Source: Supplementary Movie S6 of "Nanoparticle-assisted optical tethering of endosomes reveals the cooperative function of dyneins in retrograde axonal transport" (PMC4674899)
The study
The authors grow dorsal root ganglion (DRG) neurons in microfluidic chambers, feed fluorescent nanoparticles coated with wheat germ agglutinin (WGA) to the axon terminals, where they are taken up into endosomes, and image these endosomes in axon segments far from both terminals and cell bodies. They study how dynein motors move endosomes towards the cell body, and how laser illumination of the nanoparticles affects that movement.

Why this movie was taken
It is a fast recording of an endosome carrying a fluorescent iron oxide nanoparticle of about 100 nm (INP100-WGA), made for detailed position tracking. It is a single greyscale panel; bright spots are nanoparticle fluorescence, and the axon itself is not labelled. Oblique laser illumination, 45 W/cm2, 150 frames per second; localisation accuracy is better than 25 nm. A red arrow is drawn in the frames, presumably marking the endosome of interest. The scale bar has no printed value, there is no clock, and the playback speed and the cell-body direction on screen are not given.

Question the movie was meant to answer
How does the position of a nanoparticle-carrying endosome change over time under this illumination?

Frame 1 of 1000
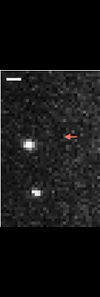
Two endosomes, each reported by its WGA-coated iron oxide cargo, sit within a stretch of sensory neuron territory far from both terminal and cell body. WGA binds sugars on membrane glycoproteins at the axon terminal, and the membrane then internalises the particle into an endosome. In axons generally, microtubules point their plus ends toward the terminal, so dynein, which walks toward minus ends using ATP, hauls such endosomes to the cell body in steps of roughly 8 nm or multiples of it. Several dyneins usually share one cargo, while attached kinesins, crowded cytoplasm or microtubule obstacles can stall or briefly reverse it.

The recording, about 6.7 s at 150 frames per second, probes how runs and pauses unfold under the laser. Iron oxide absorbs light, so local heating might alter motor activity, though this movie alone cannot separate that from ordinary transport.

For now, both endosomes appear as compact spots whose width is set by optical blur, not by organelle size. The one nearer the arrow, presumably the target, is brighter, probably because it holds more particles or lies in better focus. Neither the unlabelled axon's path nor whether the two share an axon can be seen, and one frame cannot say whether either is moving or paused.

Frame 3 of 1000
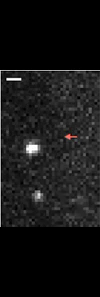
Both endosomes shift together, diagonally in the same direction, so most of this displacement is probably shared movement of the axon bundle or sample rather than dynein stepping on each cargo. If the two frames are 13 ms apart, the brighter endosome covers about a third of a scale-bar length. Were the bar about 1 µm, that would mean roughly 25 µm/s, whereas dynein cargoes in axons generally travel at up to a few µm/s. Brief mechanical drift, flexing of the axon, or frames that are not truly consecutive could each explain it; two endosomes riding the same way on parallel microtubules would fit the direction but not the speed.

The brighter endosome appears to move slightly more than its neighbour, closing the gap a little, but that difference is near the localisation noise of spots this pixelated. The neighbour also dims, which may be flicker or a small change in focus. Motor-driven travel is therefore not yet demonstrated, and separation between the two will be the better measure.

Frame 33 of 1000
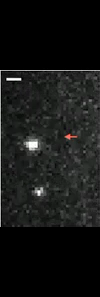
Both endosomes advance together, nearly along the line joining them, as would be expected of cargoes on parallel microtubules in one axon or bundle. Each moves about a quarter of a scale-bar length in 0.2 s. If the bar is 1 µm, that is roughly 1.3 µm/s, within the usual range for axonal dynein, so the much faster initial shift was not sustained.

The timing differs slightly. The brighter endosome creeps forward from the start, whereas its fainter neighbour stays almost still for the first half and then catches up, leaving the gap about the same. Such staggering would favour separate motor teams, each pausing and engaging on its own, over the axon or sample sliding as a whole. But the lag is only about one camera pixel, so shared drift remains possible. With the cell-body side unknown, calling this retrograde dynein transport rests on the study design, and nothing here isolates an effect of laser heating.

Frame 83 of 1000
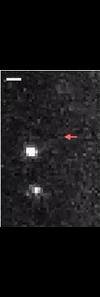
The brighter endosome now moves on its own, the clearest sign so far that its cargo motion is separate from sliding of the whole axon or sample. For most of the interval both endosomes creep by only about one camera pixel in the same direction, as slow transport or small shared drift would give. Then, within about 27 ms at the end, the brighter one jumps roughly two-thirds of a scale-bar length toward its neighbour, which stays nearly still, so the gap shrinks by about a fifth. Two-thirds of that jump falls in the first 13 ms, so it is already slowing.

If the bar is 1 µm, the jump averages about 24 µm/s, too fast for dynein or kinesin stepping. The endosome may have been held by an obstacle or opposing kinesins while stretched linkages stored tension, then recoiled on release. A shorter bar or skipped frames could instead make an ordinary run look this abrupt. Laser heating remains possible but untested, and the direction toward the cell body is still unknown.

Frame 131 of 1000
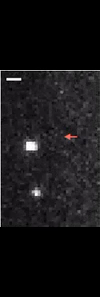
The two endosomes now travel in opposite directions, which shared drift cannot produce. The brighter one edges a little further toward its neighbour, then reverses and withdraws by nearly half a scale-bar length in about 0.27 s. The fainter one moves the other way by about a fifth of a bar, then stalls. The gap widens back to roughly its size before the jump, though the brighter endosome retraces only part of its own path. Both also sway sideways together, so the axon or sample still wobbles.

If the bar is 1 µm, the withdrawal averages about 1.7 µm/s, a plausible motor speed and much slower than the jump. The jump may therefore have been a backward slip after motors lost their grip, with re-engaged motors now regaining ground; a dynein–kinesin tug-of-war would also fit. If both endosomes ride similarly oriented microtubules, dynein cannot be driving both, but the frames do not show which moves toward the cell body.

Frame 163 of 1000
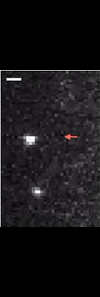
The brighter endosome keeps withdrawing from its neighbour in a steady run, as expected when one motor team dominates and walks processively along a microtubule. It covers a little over two-fifths of a scale-bar length in about 0.21 s with no resolved pause or reversal. If the bar is 1 µm, that is about 2 µm/s, similar to the earlier withdrawal and within the usual range for axonal motors. Added to that withdrawal, this run probably recovers all the ground covered in the fast jump, which favours a slip followed by re-engaged motors over a balanced tug-of-war.

The fainter endosome barely advances, by about a tenth of a bar in the same direction, so its opposite movement was not sustained and now says little about opposing motors. The gap widens by about a tenth, so shared drift cannot explain the run, although both endosomes still sway sideways together, probably from movement of the axon or sample. Which motor is pulling, and any effect of laser heating, remain unresolved.

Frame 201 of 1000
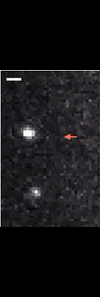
The motor team on the brighter endosome stays engaged, carrying its cargo further from the neighbour with no resolved reversal. It covers about two-fifths of a scale-bar length in 0.25 s, or about 1.7 µm/s if the bar is 1 µm, close to the previous two intervals. Small hesitations are no larger than about a camera pixel, so they cannot be read as motor pauses, still less as single 8 nm steps.

The fainter endosome makes no net progress along this line, so nearly all the widening, a little over a tenth of the gap, is the brighter one's own travel. Both still shift sideways together, as the axon or sample would move.

Summed over these intervals, the withdrawal now exceeds the fast jump. That argues against a purely elastic return and for ATP-driven transport. The neighbour is probably detached from active motors, tethered or stalled. Dynein remains the likely but unproven motor, and no laser effect can be isolated.

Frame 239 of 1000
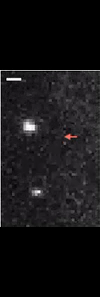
The brighter endosome continues the same processive run and then stops, so its motors first keep a productive grip and then cease to gain ground. It moves a little over two-fifths of a scale-bar length further from its neighbour in the first 0.2 s, about 2 µm/s if the bar is 1 µm. Over the last 0.05 s it makes no measurable progress, where the run's pace would have carried it about another tenth of a bar. The fainter endosome makes no net progress along this line, and both still sway sideways together.

Such an even speed followed by a stop could mean that the load has risen to match the motors' force, or simply an ordinary pause. It does not reveal how many motors pull: in purified systems, one activated dynein–dynactin complex runs about 5 µm on average [PMC4158905], so my earlier "motor team" was an assumption. Steadiness is not evidence against laser heating either, because a particle this small should warm to a constant temperature within microseconds; comparing laser powers would be needed.

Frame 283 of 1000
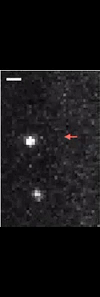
The brighter endosome stalls and then snaps back toward its neighbour. For about 0.28 s its motors gain only about 0.15 of a scale-bar length, less than a camera pixel, as if pulling near their limit. Then, within a single 13 ms step, it moves about 1.1 bars, losing more than half of the ground gained in the long run. The fainter endosome shifts the same way by only about a tenth of a bar, so this is not whole-axon sliding.

If the bar is 1 µm, the snap exceeds 80 µm/s, far beyond stepping by dynein or kinesin. A second jump the same way, again after a near-pause, strengthens the case for load: motors may pull against a tether, obstacle or bent microtubule until they stall, then lose their grip and let stored tension recoil the cargo. The tether itself is not visible. Skipped frames could still exaggerate the speed, and without the cell-body direction, "backward" remains a guess.

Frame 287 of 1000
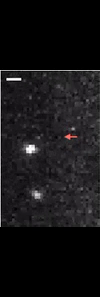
The brighter endosome continues its recoil toward its neighbour and slows sharply, as a cargo would when released tension is spent against viscous axoplasm. It moves about half a scale-bar length in 27 ms: roughly four-fifths of that in the first 13 ms and the rest in the second, each step being a fraction of the one before. The fainter endosome shifts by only about a twentieth of a bar, so axon movement cannot account for it. Together with the earlier part of the snap, the endosome has now lost most of the ground gained in its long run.

If the bar is 1 µm, the faster step averages more than 30 µm/s, well beyond axonal motors. Free diffusion is also unlikely, because an endosome in cytoplasm would rarely cover that distance in 13 ms. The decaying speed supports motor detachment and elastic recoil: dropped frames could mimic a jump, but would not readily produce a smooth slowing. Whether motors have since re-engaged is not yet visible, and laser heating remains untested.

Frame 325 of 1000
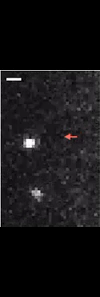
The brighter endosome resumes travel away from its neighbour soon after the recoil, so a motor has probably regained a productive grip on the microtubule. It first settles another tenth of a scale-bar length toward its neighbour, the tail of the recoil, and rests there; within about 0.07 s of the start it is moving away again. Over the next 0.07 s it gains about a quarter of a bar, but the neighbour moves the same way by half as much, so part of this is shared axon or sample movement. The brighter one then withdraws alone, covering over a fifth of a bar in 0.12 s. If the bar is 1 µm, that is about 1.8 µm/s, close to the earlier run.

Returning to the same direction and speed so soon suggests the motors stayed on the endosome and rebound the track. It also repeats the sequence after the first jump, supporting a cycle of run, stall, recoil and re-engagement. Alternatively, the motors may never have let go and a bent microtubule may have sprung back beneath them. Neither motor identity nor a laser effect is resolved.

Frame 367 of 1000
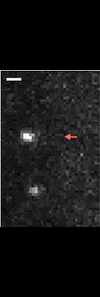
The brighter endosome keeps the run it resumed, advancing in the same direction throughout, so its motors remain engaged. It covers a little over two-fifths of a scale-bar length in 0.28 s, about 1.6 µm/s if the bar is 1 µm and close to its earlier runs. Progress is slowest in the first 0.08 s, but no lasting stop or reversal is resolved.

The neighbour stays still for about the first 0.15 s, so the gap widens by about a quarter of a bar and that part is the endosome's own travel. For the rest of the interval the neighbour moves the same way by about 0.15 bar and the gap hardly changes. This later stretch could therefore be axon or sample movement carrying both cargoes, or each could be riding its own motors on parallel tracks; both also shift sideways together, which favours shared movement for at least part of it. Motor identity and laser effects remain unresolved.

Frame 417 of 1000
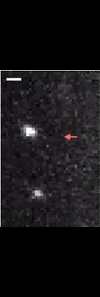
The brighter endosome's motors carry it further away from its neighbour, so they still have a productive grip. After a near-pause of about 0.07 s it covers roughly a third of a scale-bar length in 0.27 s, with no resolved reversal. If the bar is 1 µm, that is about 1.3 µm/s, somewhat slower than the preceding stretch, as a rising load would make it.

The fainter endosome moves the opposite way by almost a fifth of a bar, giving up what it had just gained. This weakens my earlier view that it is simply detached, tethered or stalled; motors of opposite direction, or similar motors on oppositely oriented microtubules, could pull the two apart. Alternatively, the whole axon may be sliding toward the fainter endosome's side, hiding part of the brighter one's travel: the gap itself widens at about 1.7 µm/s, matching the earlier long run. Both also shift sideways together, so some shared movement persists. Motor identity remains unresolved.

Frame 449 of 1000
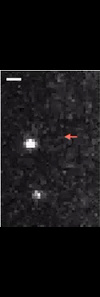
The motors on the brighter endosome stall, and the cargo then snaps back toward its neighbour for the third time. For about 0.2 s the endosome gains only a tenth of a scale-bar length and then starts to slip; then, within a single 13 ms step, it moves about 0.9 bar, closing the gap by about a fifth. The fainter endosome shifts the same way by less than a tenth of a bar, so the axon is not sliding as a whole.

If the bar is 1 µm, the snap exceeds 60 µm/s, again beyond axonal motors. All three snaps follow a near-pause and point the same way, which random skipped frames would not readily produce. They come roughly 1.35 and 1.1 s apart, as if slow, motor-driven travel repeatedly loads an elastic tether or bends a microtubule until the motors, or their hold on the cargo, give way. The tether is still inferred, and continuous illumination alone does not obviously explain this timing.

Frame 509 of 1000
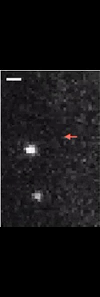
The motors on the brighter endosome restart only weakly, so their grip is probably poor or repeatedly lost. The endosome first drops another 0.3 of a scale-bar length toward its neighbour within 27 ms, the tail of the third recoil, and comes to rest close to where the earlier recoils ended, as a cargo pulled back to one anchor point would. It then regains about 0.25 bar over 0.3 s, with a pause of about 0.13 s on the way, and stops. At the end it falls back 0.4 bar within 40 ms. The neighbour moves the same way by about 0.15 bar, so part of this is shared.

If the bar is 1 µm, that last drop averages about 10 µm/s, or about 7 relative to the neighbour: smaller than the earlier snaps, but still too fast for axonal motors, so it looks like another release. It comes less than half a second after the third snap and without a long run to load a tether, so the regular cycle I proposed now looks doubtful. Motor grip may fail at different loads, more like a chance event than a timer.

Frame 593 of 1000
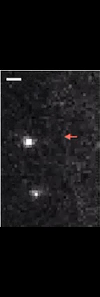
The motors on the brighter endosome regain enough grip to move it away from its neighbour again, so the weak hold I inferred in the last note was temporary. Over the first 0.19 s the endosome covers nearly 0.3 of a scale-bar length, but the neighbour returns the same way by more than half as much, so only about 0.15 bar of this is its own travel. It then nearly stalls for about 0.28 s, gaining less than a tenth of a bar. In the last 0.09 s it advances alone by about 0.15 bar, about 1.7 µm/s if the bar is 1 µm and the pace of earlier runs, which fits renewed motor pulling.

The gap widens by about a third of a bar, at least as much as the preceding drop took away, so this looks like fresh motor work rather than elastic return. The stall gives way to an advance rather than a snap, so stalling alone does not trigger release; the load may be low after so short a run. Motor identity and laser effects remain unresolved.

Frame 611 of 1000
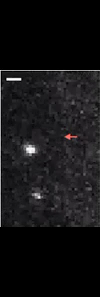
The motors on the brighter endosome lose their hold again, and the cargo snaps back toward its neighbour. It first edges away by about a tenth of a scale-bar length over 0.09 s, slowing at the end. In the last 27 ms it moves over 0.6 bar, almost three-quarters of it in the final 13 ms. If the bar is 1 µm, that averages about 24 µm/s and reaches at least 35, beyond axonal motors. The fainter endosome shifts the same way by only about a tenth of a bar, so shared axon or sample movement explains a small part.

This release ends a short fresh advance rather than a long stall. It comes about 1.1 s after the third snap, so the load-and-release cycle I had doubted regains some support, although the smaller drop in between does not fit. The build-up over two steps could mean grips failing in succession, or a release that began partway through the first step; the sampling is too coarse to tell.

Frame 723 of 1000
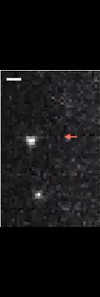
The motors on the brighter endosome recover from the snap, but through broken pulls rather than one steady run. The cargo first settles another fifth of a scale-bar length toward its neighbour, the tail of the recoil, and rests for about 0.1 s. It then withdraws by about 0.4 bar in 0.12 s and slows almost to a stop. A sudden backward shift of about 0.3 bar follows, most of it within 13 ms, and the neighbour moves the same way by about half as much. This is probably another small release, with the axon or a shared linkage carrying the neighbour along. The brighter endosome creeps back, partly together with its neighbour, and then pulls away, travelling about 0.3 bar alone in the last 0.13 s.

If the bar is 1 µm, the two pulls average roughly 2 and 2.5 µm/s relative to the neighbour, plausible for axonal motors and perhaps quick because the load is lighter soon after release. The gap ends about 0.6 bar wider, roughly undoing the last large snap and again fitting renewed motor engagement. Whether dynein is pulling remains unproven.

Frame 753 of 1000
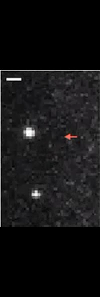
The motor pull that began late in the last interval continues as a sustained run, so the motors on the brighter endosome are now gripping well. The cargo moves about half a scale-bar length away from its neighbour in 0.2 s with no resolved reversal, or about 2.5 µm/s if the bar is 1 µm, similar to the preceding pull. My last note's "broken pulls" therefore described only the start of this recovery.

The fainter endosome hardly moves along this line, so nearly all the widening is the brighter one's own travel. Both jog sideways together by almost a fifth of a bar within about 33 ms, as axon or sample movement would produce, yet the run continues through it.

The speed holds as the cargo advances, so any elastic load is probably still well below stall. The earlier large snaps came 1.1 to 1.35 s apart and the last was about 0.95 s ago, so a strict load-and-release cycle would predict a stall and recoil soon; the smaller drops in between make that prediction weak.

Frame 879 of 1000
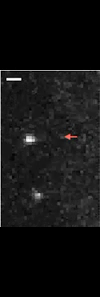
The motors on the brighter endosome complete their run, stall, and then lose ground in two abrupt releases. The cargo pulls away from its neighbour by half a scale-bar length in 0.25 s (about 2 µm/s if the bar is 1 µm), then gains only about another tenth in the next 0.2 s and begins to slip. It drops almost 0.3 bar within 13 ms, slides slowly for about 0.07 s, then drops nearly another half bar, most of it within 27 ms, and settles. The whole loss, about one bar, takes roughly 0.16 s. The neighbour shifts the same way by about 0.15 bar, so axon or sample movement explains only a small part.

Both drops, at about 20 µm/s or more at their fastest, are too quick for a motor-driven reversal, so an opposing kinesin need not be invoked for them. The slow slide between suggests that some motors held or rebound briefly. The endosome comes to rest roughly 0.6 to 0.9 bar short of where earlier recoils ended, as if motors caught it before the tension was fully spent. The reversal began about 1.5 s after the last large snap, later than the earlier spacing. The cargo then stays still for about 0.13 s and no restart is visible yet.

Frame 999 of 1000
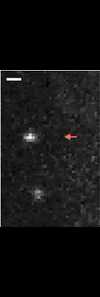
The motors on the brighter endosome regain their grip, pull it away from its neighbour with progressively less speed, stall, and then release it once more. The cargo first withdraws by about a third of a scale-bar length in 0.15 s (2.4 µm/s if the bar is 1 µm), pauses for about 0.12 s, and advances another 0.4 bar over the next 0.35 s, or about 1.1 µm/s. It then stands still for about 0.17 s. Such slowing fits motors pulling against a growing elastic load. In the very last step the endosome falls back almost 0.6 bar within 13 ms, more than 40 µm/s, while its neighbour barely shifts along this line, so the axon is not sliding as a whole.

This snap begins about 1.1 s after the previous reversal began, within the earlier spacing, and its speed excludes an opposing motor as the direct cause. The recording stops before the recoil's end can be seen. The movie therefore closes with repeated slow pulls and abrupt retreats, best explained by load and release, although the tether is inferred. Dynein's role and any laser effect need a known cell-body direction and comparison of illumination powers.

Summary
Sensory axons ship endosomes from terminal to cell body mainly on dynein, which walks along microtubules using ATP. Here the WGA-particle cargo reports two endosomes; axon, microtubules and motors are unlabelled. The brighter endosome repeatedly pulls away from its neighbour, stalls and snaps back. Large snaps come near 0.53, 1.87, 2.98, 4.05, 5.57 (two stages) and 6.65 s, with smaller ones near 3.35 and 4.5 s. If the bar is 1 µm, runs average about 1–2.7 µm/s, plausible for axonal motors, while the snaps cover up to 1.8 bars and reach from about 15 to over 80 µm/s, too fast for stepping. The larger snaps decay within a few tens of milliseconds, as elastic recoil against viscous drag would. Motors probably load an elastic tether or bend a microtubule until their grip fails. The neighbour makes one short advance early on and otherwise mostly stays in place, but tends to shift slightly the same way when the brighter one snaps. The cell-body direction is unknown, so dynein's role remains unproven in this movie.

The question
Largely answered. Under this illumination the endosome follows a sawtooth: slow runs one way, stalls, and abrupt losses the other way. No sampled 13 ms step exceeds 0.15 bar in the run direction, whereas many do in the other, so skipped frames are an unlikely explanation. Runs show in frames 95–230, 299–417, 711–791 and 879–971; snaps start at frames 79, 281, 447, 607, 835 and 997, and smaller ones at 503 and 675. Frame 999 lies about half a bar from the start and the gap is wider by about 0.6 bar, so most motor work is lost, though the last recoil is cut off. Absolute speed needs the bar's value, and single motor steps are not resolved here. No laser effect can be measured without other powers. The paper's movies S4 and S5, of dye-stained and quantum-dot endosomes according to its supplement, show the same slow pulls and abrupt losses, so iron oxide is not required. In S5 the cargo enters, is held through about fifteen cycles and leaves in its pulling direction, which suggests that pulls follow the direction of net transport.

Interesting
First, the first six distinct recoils that can be followed to their end, large and small, stop within about 0.35 bar of one another, although they start from places spread over about 1.3 bars; before the large snaps that end long runs, the speed falls from about 2 to 0.5–0.8 bar per second. This points to a nearly fixed anchor and a load that grows with distance. I am fairly confident of the pattern, less so of the anchor's nature; the fifth-second retreat stopped short, perhaps caught by motors. Imaging microtubules and membrane during the cycle, or cutting the axon's other tethers, would test it.

Second, the cargo usually resumes the same direction within about 0.1 s. Motors may stay on the endosome and rebind, or never let go while a bent microtubule recoils. I am fairly confident of the resumption, not the mechanism. Release timing looks irregular: large snaps are 1.1–1.5 s apart but smaller ones fall between. Partially inhibiting dynein while tracking many endosomes would show whether release depends on load and motor number.

Third, the neighbour lurches by about a tenth of a bar toward the recoil side at most snaps and often drifts back, suggesting that the two cargoes share a flexible axon shaft or linkage. Confidence is moderate, because the shifts are smaller than a camera pixel and sample wobble is present. Tracking a fixed marker on the axon membrane together with both endosomes would separate these.

